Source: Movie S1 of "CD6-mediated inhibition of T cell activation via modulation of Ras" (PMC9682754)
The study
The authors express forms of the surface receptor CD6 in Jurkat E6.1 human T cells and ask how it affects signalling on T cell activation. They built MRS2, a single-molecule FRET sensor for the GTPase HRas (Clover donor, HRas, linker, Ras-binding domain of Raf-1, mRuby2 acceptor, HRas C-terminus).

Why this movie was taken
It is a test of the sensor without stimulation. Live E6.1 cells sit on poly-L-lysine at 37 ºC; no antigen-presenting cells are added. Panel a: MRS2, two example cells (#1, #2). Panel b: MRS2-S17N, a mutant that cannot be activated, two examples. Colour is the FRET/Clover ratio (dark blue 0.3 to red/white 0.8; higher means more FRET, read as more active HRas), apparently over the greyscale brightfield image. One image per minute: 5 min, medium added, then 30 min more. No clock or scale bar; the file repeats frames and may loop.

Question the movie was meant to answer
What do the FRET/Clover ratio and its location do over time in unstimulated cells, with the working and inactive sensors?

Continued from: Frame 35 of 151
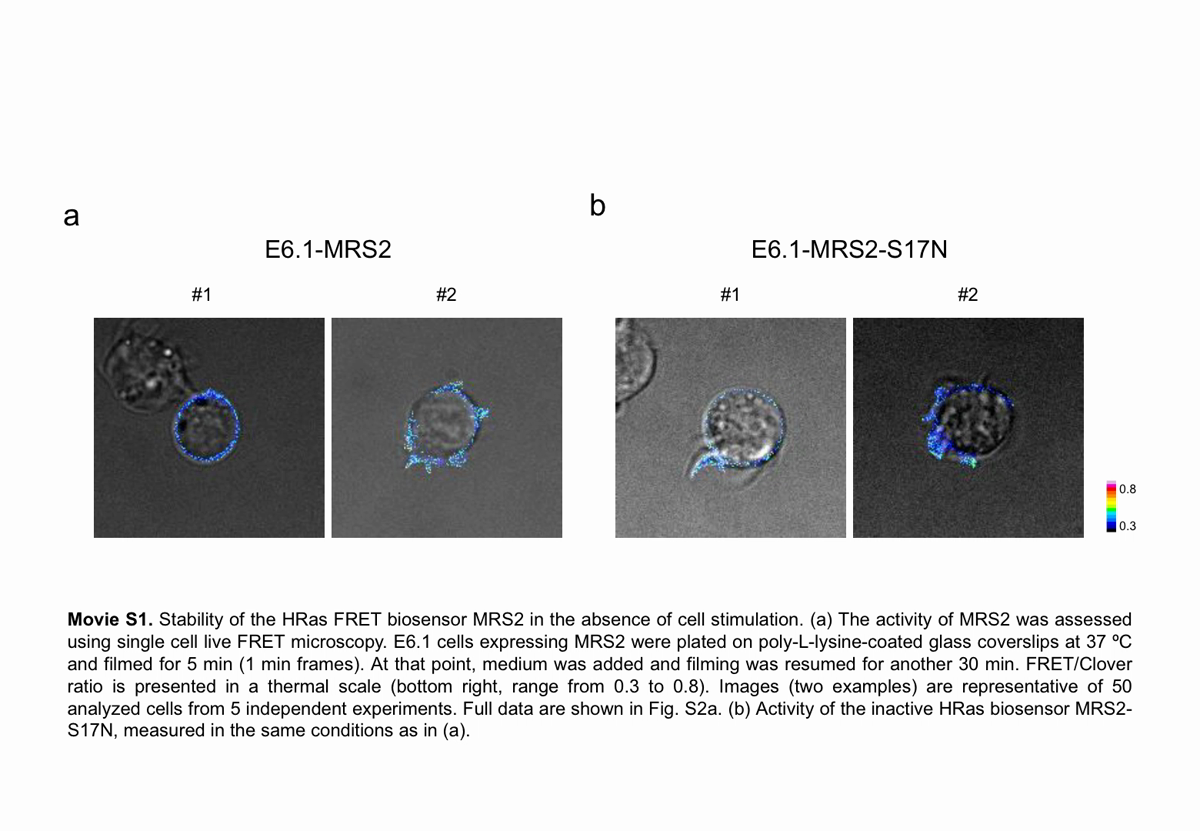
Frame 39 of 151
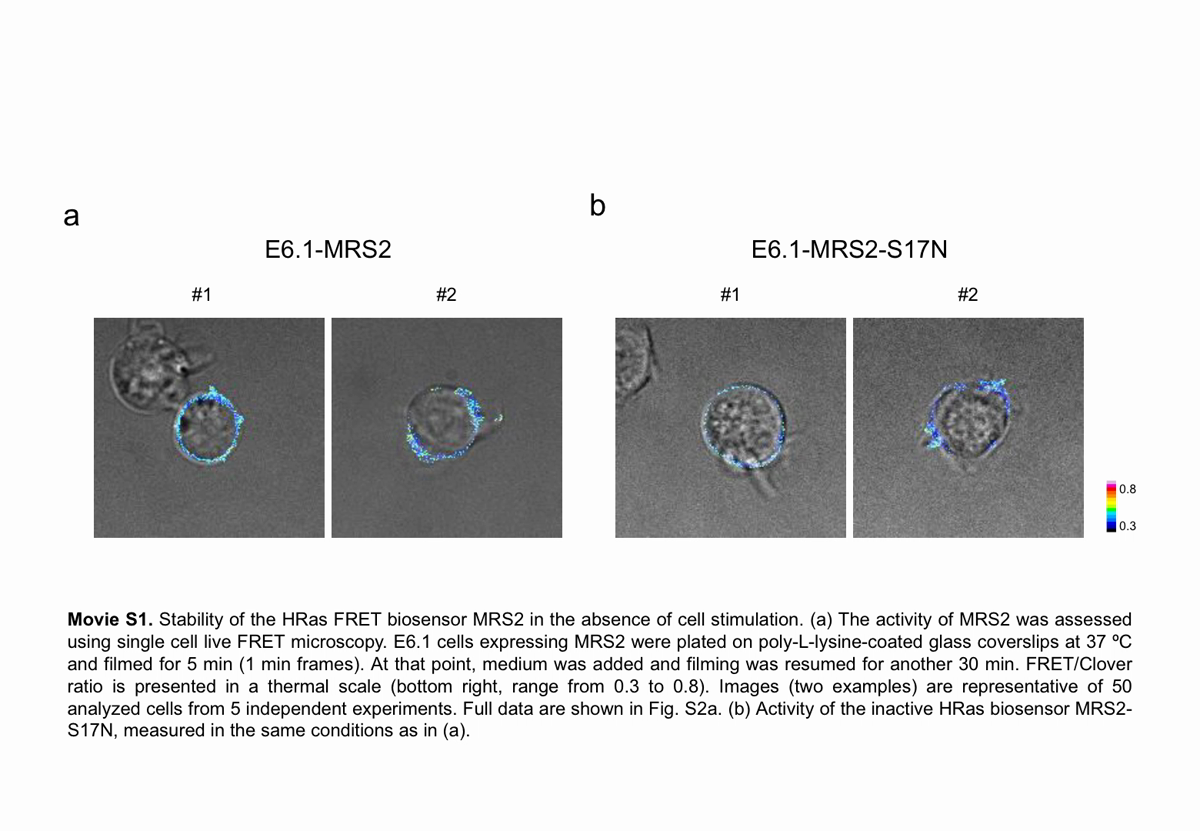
The T cells again move their protrusions, and the rim of MRS2 #1 steps up for the first time, from about 0.41 to 0.45, with short bumps on its edge more distinct than before. A little basal HRas-GTP could do this, perhaps after contact with the neighbour, which now has processes close by. But the rise is nearly equal all round the rim, and no greater on the side facing the neighbour, whereas contact-driven Ras activation would be expected to begin near the contact. The other three cells barely change, so it is not a shared shift in the film; focus or signal strength in that one field is a likely cause. The value still sits in the lower third of the scale and must persist before it counts as activation.

MRS2 #2 has gathered its tufts into two edge patches on opposite flanks, with a thin process whose tip carries an isolated, raised patch of signal. S17N #2 has lost its large clumps and keeps two smaller tufts, well apart. S17N #1 has withdrawn its curved process and extended a straighter one almost without ratio signal, so protrusions continue to form that the ratio map misses, probably because the sensor signal there is too weak or out of focus.

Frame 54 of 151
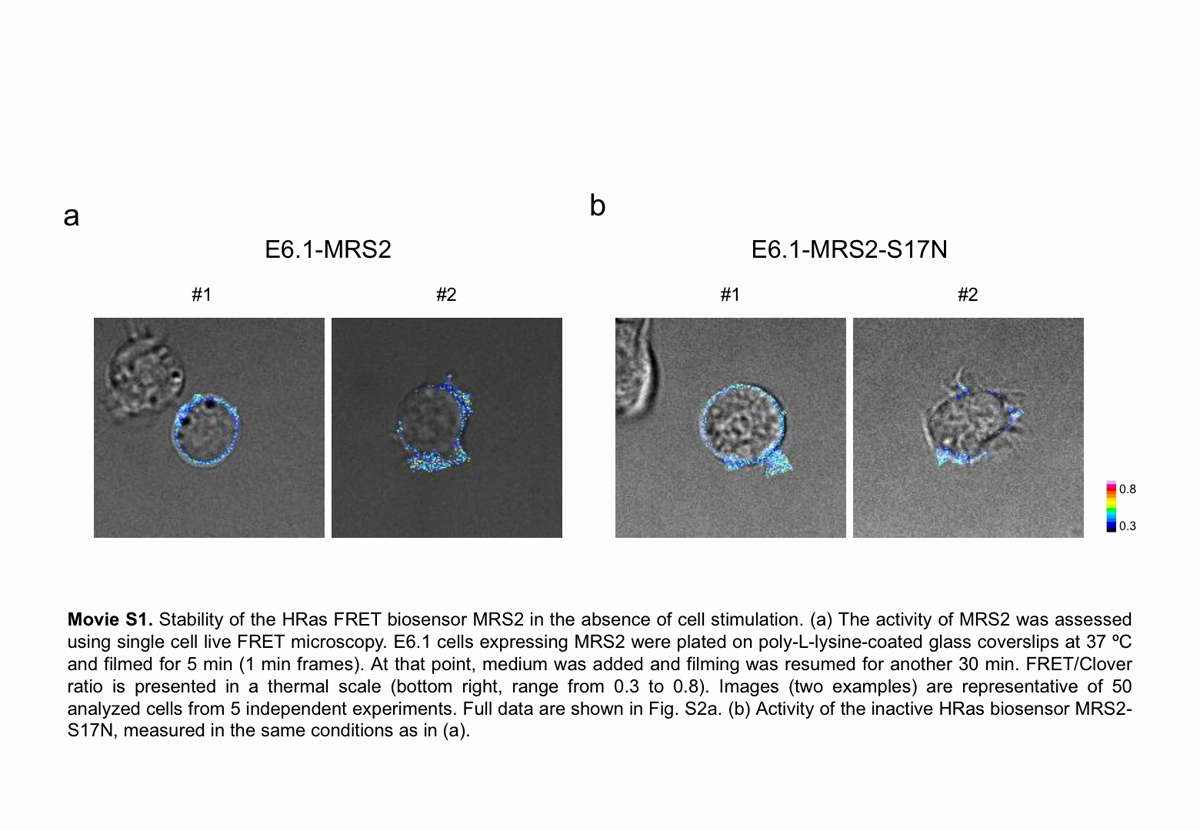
The T cells continue cycling protrusions without building up HRas-GTP, and the rise in MRS2 #1 did not last. It was gone in the very next image: the bumps were largely resorbed and the rim returned to about 0.41, then edged up only slightly. A whole-rim rise present in a single one-minute image fits focus or signal variation better than the contact-driven activation I considered at frame 39.

S17N #1, which until now made mostly single, slender processes, sends out a long tapered process with a shorter one beside it and then a fan-shaped ruffle, all well covered by sensor. The outer part of the fan averages about 0.47, above the broad ruffle of about 0.42 that MRS2 #2 has gathered on one flank after a phase of spikes. Because HRas in S17N cannot be activated, protrusion alone can lift the ratio this far. It does not cover everything, though: the spikes of MRS2 #2 held values above mid-scale that the fan lacks.

S17N #2 becomes angular, with many spikes and sheets showing almost no ratio signal, so the map samples its protrusions poorly.

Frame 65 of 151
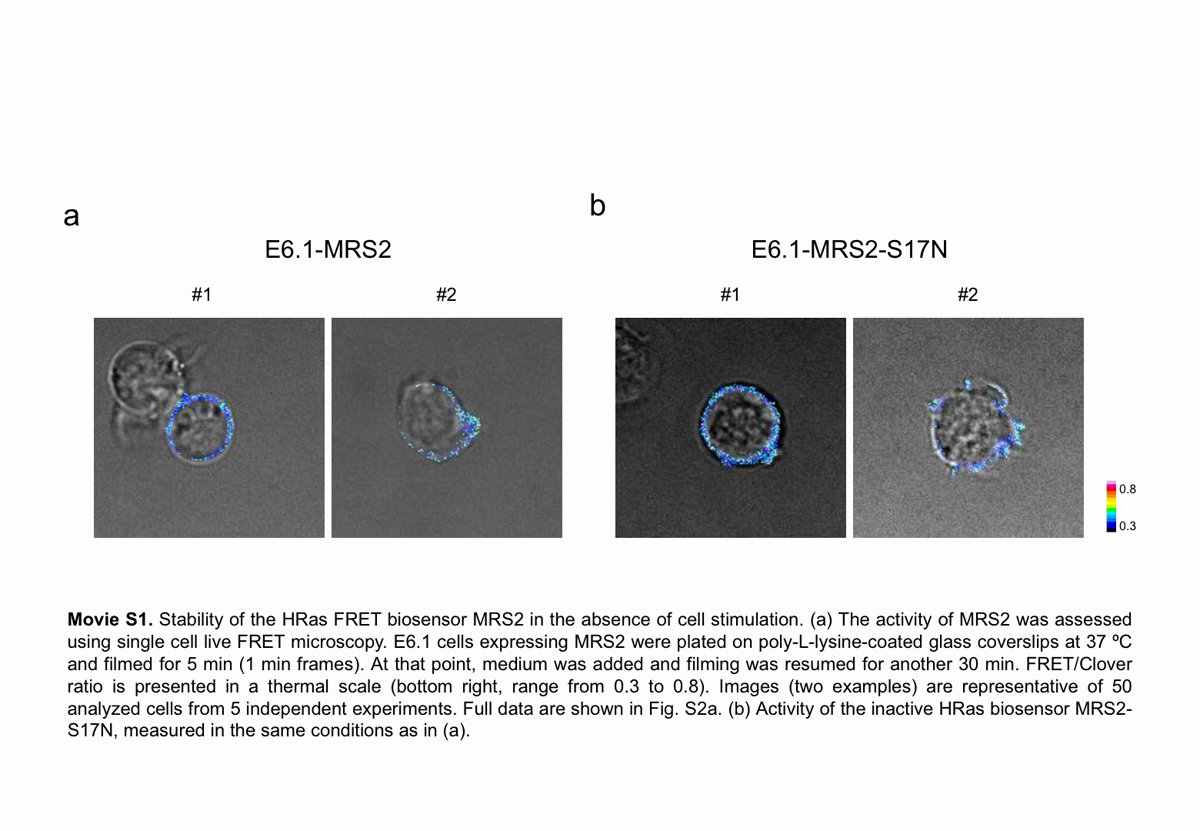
The T cells keep cycling their protrusions, and contact with another T cell does not visibly raise HRas-GTP. The neighbour of MRS2 #1 moves up against it and appears to stay attached, yet the rim remains low, including at the contact. This counts further against contact-driven activation, as expected if no antigen receptor is engaged. A small spike on MRS2 #1, away from the contact, came and went.

MRS2 #2 breaks up its broad ruffle, raises several spikes, then gathers one pointed ruffle on a different flank. During the spiky phase, one spike and the adjoining edge briefly exceed mid-scale, the highest values so far, before disappearing with the spike. Brief local HRas-GTP cannot be excluded, but a one-sided, short-lived rise also fits an edge moving between the Clover and FRET exposures.

S17N #1 withdraws its fan to a small tuft and its raised values fade, while S17N #2 rounds up somewhat and redistributes its tufts. The mutant's signal thus also follows protrusion shape.

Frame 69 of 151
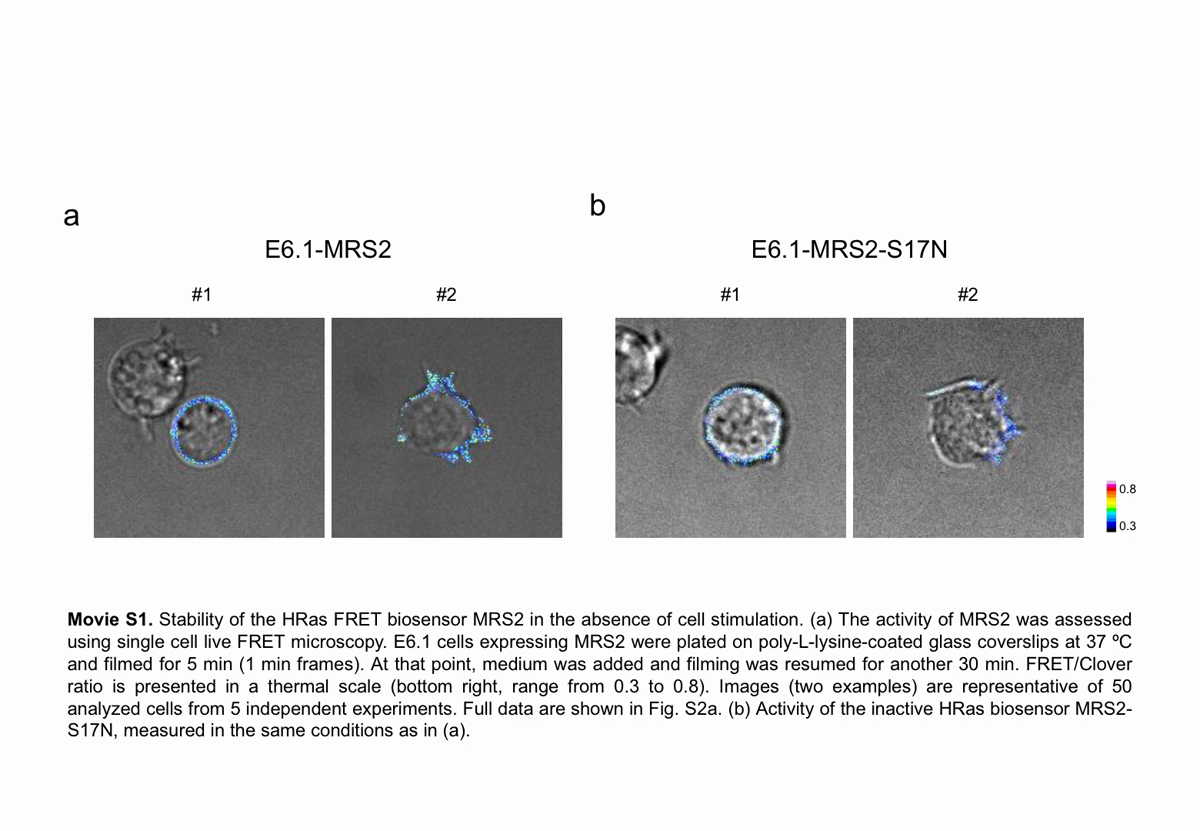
The T cells switch protrusion sites again, and HRas-GTP shows no general rise. The neighbour has pulled away from MRS2 #1, leaving a narrow gap, so the attachment I described at frame 65 was brief. The MRS2 #1 rim stays low and even after release, with no mark where the cells had touched, as expected if no receptor signalling was engaged there.

MRS2 #2 replaces its single pointed ruffle with spiky clusters on several flanks. The raised values are strongest in one new cluster, while others are mostly low, so protrusion alone does not set the ratio; local thickness, movement or a little HRas-GTP could explain the difference.

S17N #2 becomes more one-sided, with tufts of low ratio on one flank and a long, thin process almost without ratio signal extending from the other side. S17N #1 loses most of its tuft, leaving a small bump barely covered by sensor; its paler rim may come from the brighter brightfield beneath rather than higher FRET.

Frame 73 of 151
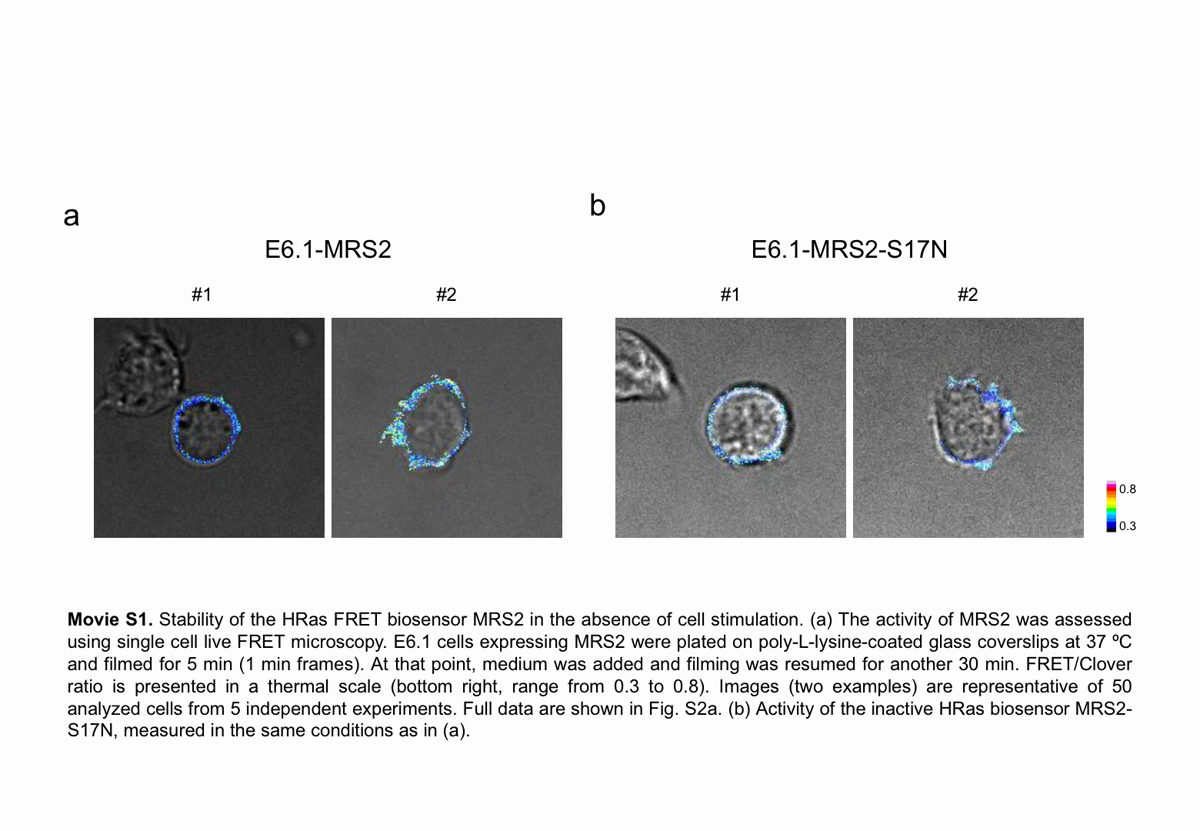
The T cells again move their protrusion sites, and HRas-GTP remains low in most of the sampled membrane. MRS2 #2 has withdrawn its previous spiky clusters, lengthened slightly, and built a ruffle with smaller tufts on the formerly smooth, thinly covered flank. Raised speckles now run along much of that flank, up to about mid-scale, rather than sitting in one cluster. Modest HRas-GTP along a newly active edge is possible, but low values are intermixed, so thin membrane that moved between exposures remains at least as likely; the test is whether the rise outlasts the ruffle.

MRS2 #1 puts out small bumps on the side away from its neighbour, which lies very close again; its rim stays low there, with only a few raised speckles at the bumps.

S17N #2 has lost its long process and spread tufts around more of its edge, some slightly raised, while S17N #1 regains a small sensor-covered tuft. The mutant's protrusions therefore still cycle and carry similar, if weaker, ratio changes.

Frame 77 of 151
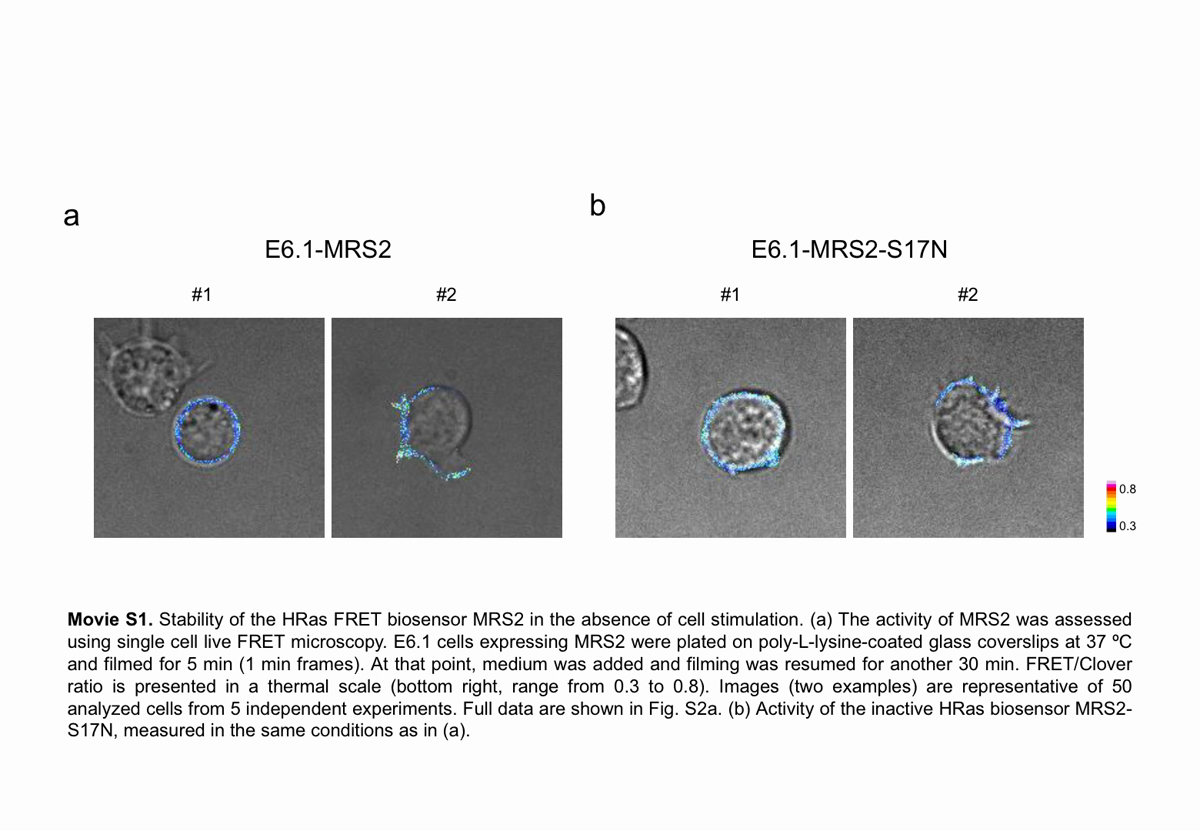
The T cells move their protrusions once more, and the raised ratio in MRS2 #2 largely fails the test I set at frame 73. That cell has taken down its broad ruffle, leaving two small spiky points joined by a fairly straight edge, and has thrown out a long curved sheet from its underside. The edge between the points is now mostly low, while raised speckles remain at the points and appear on the new sheet's outer margin. Lasting HRas-GTP along that flank is therefore unlikely, although a pulse lasting about a minute could be missed. Its opposite side is smooth and carries no ratio signal, so HRas activity there is unmeasured.

MRS2 #1 has resorbed its bumps and stays low, with the spiky neighbour now slightly apart. S17N #1 becomes a little angular, and its rim reads at least as high as that of MRS2 #1, so the working sensor still shows no clear activity above the inactive floor. S17N #2 gathers its tufts into sharper spikes on one flank, mostly low.

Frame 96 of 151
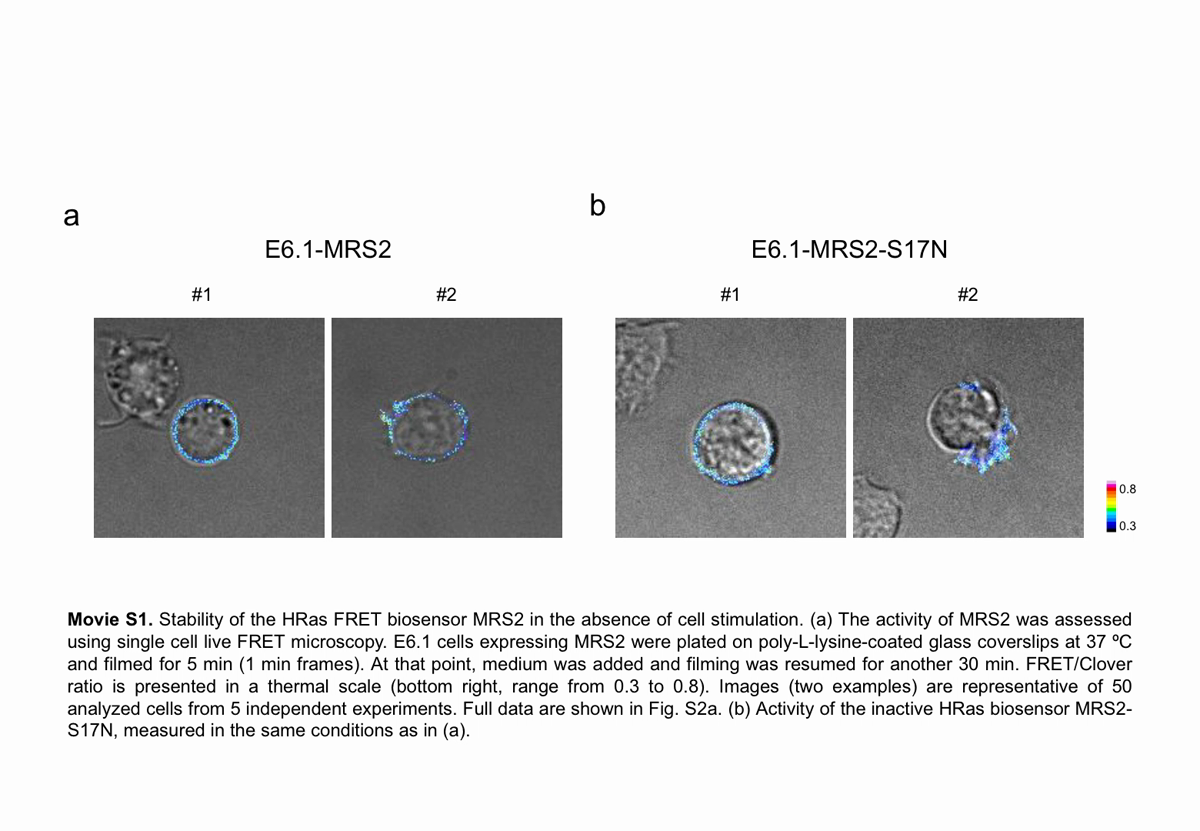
The T cells keep relocating their actin-rich protrusions, and HRas-GTP still does not build up. In MRS2 #2 the main site appears to travel around the cell: spikes around much of its edge give way to a compact ruffle on one flank, then three spikes on the adjoining side, then a pointed ruffle beyond them, which shrinks to a small tuft. Actin assembly may be propagating to neighbouring membrane, as circulating waves do in other motile cells, but one image per minute cannot rule out independent bursts.

Raised ratios move with these protrusions and leave low membrane behind. As MRS2 #2 rounds up, its sensor map covers nearly the whole rim, including the flank unmeasured at frame 77, and most of it is low.

S17N #2 gathers scattered spikes into a broad ruffle with raised speckles outside, while S17N #1 rounds up and its tuft shrinks. MRS2 #1 loses a brief bump; its rim lightens slightly but does not clearly exceed S17N #1, so the inactive floor still accounts for it.

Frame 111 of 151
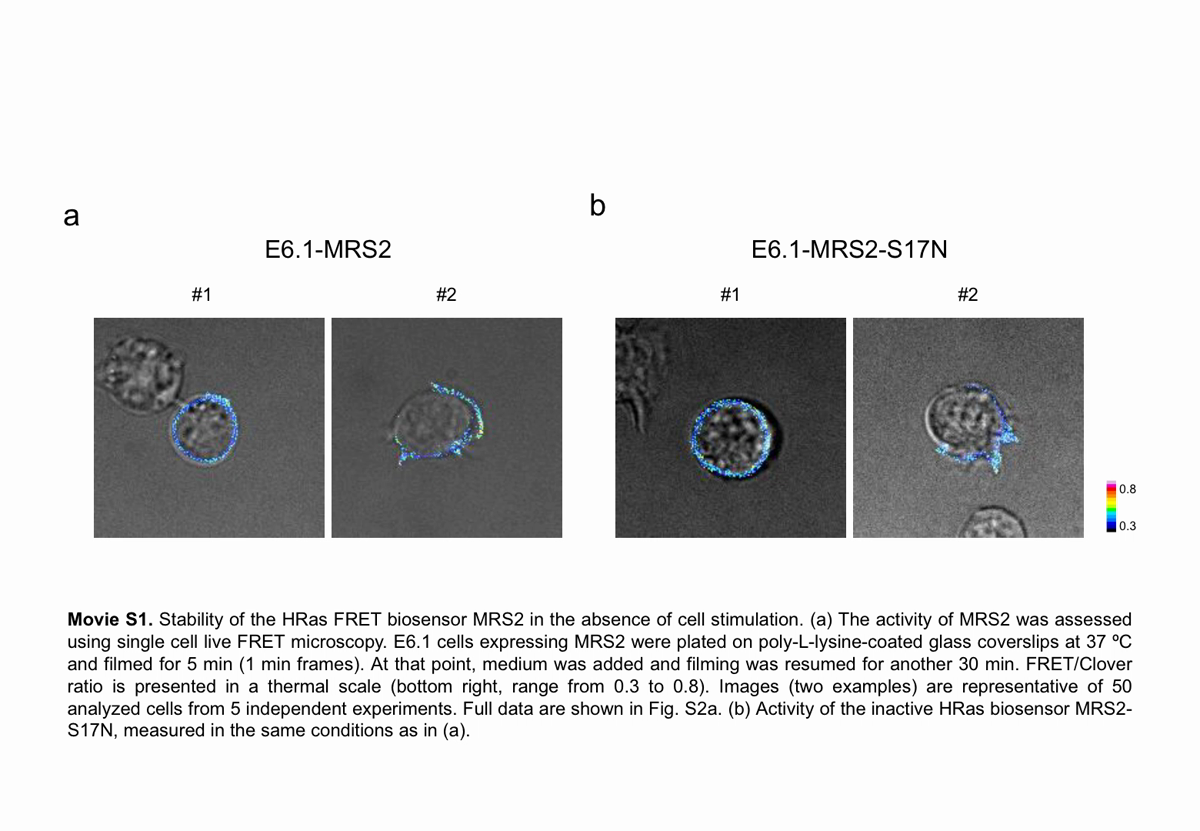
The T cells keep reorganising their edges without stimulation, and HRas-GTP still shows no lasting rise, but MRS2 #2 gives the best candidate so far for a brief local one. It swells its small tuft into a large ruffle, then breaks it into spikes on several sides, and ends with a long curved sheet on roughly the opposite flank, leaving the old site smooth. Protrusions arose on both sides before the sheet formed, so competing bursts of actin assembly now fit better than the travelling wave I suggested at frame 96.

The outer part of that large ruffle averages about 0.53, with over a third of it above mid-scale, the largest raised area in the film so far; the new sheet's outer margin is milder. S17N #2 carries raised speckles at its tips, but its protrusions average no more than about 0.48, so the mutant does not reproduce this. The ruffle is broad and densely covered, which makes thin membrane alone a weaker explanation. High and low speckles remain intermixed, though, and MRS2 #2 has a noisier ratio than S17N #2, so brief local HRas-GTP, noise and movement between exposures all remain open.

S17N #2 splits its ruffle into two tufts, brings them closer, then sharpens them into spikes, always mainly on one flank, so it is more stably polarised. S17N #1 finishes absorbing its tuft. MRS2 #1 stays low as its neighbour comes up against it again, with only a slight bump away from the contact.

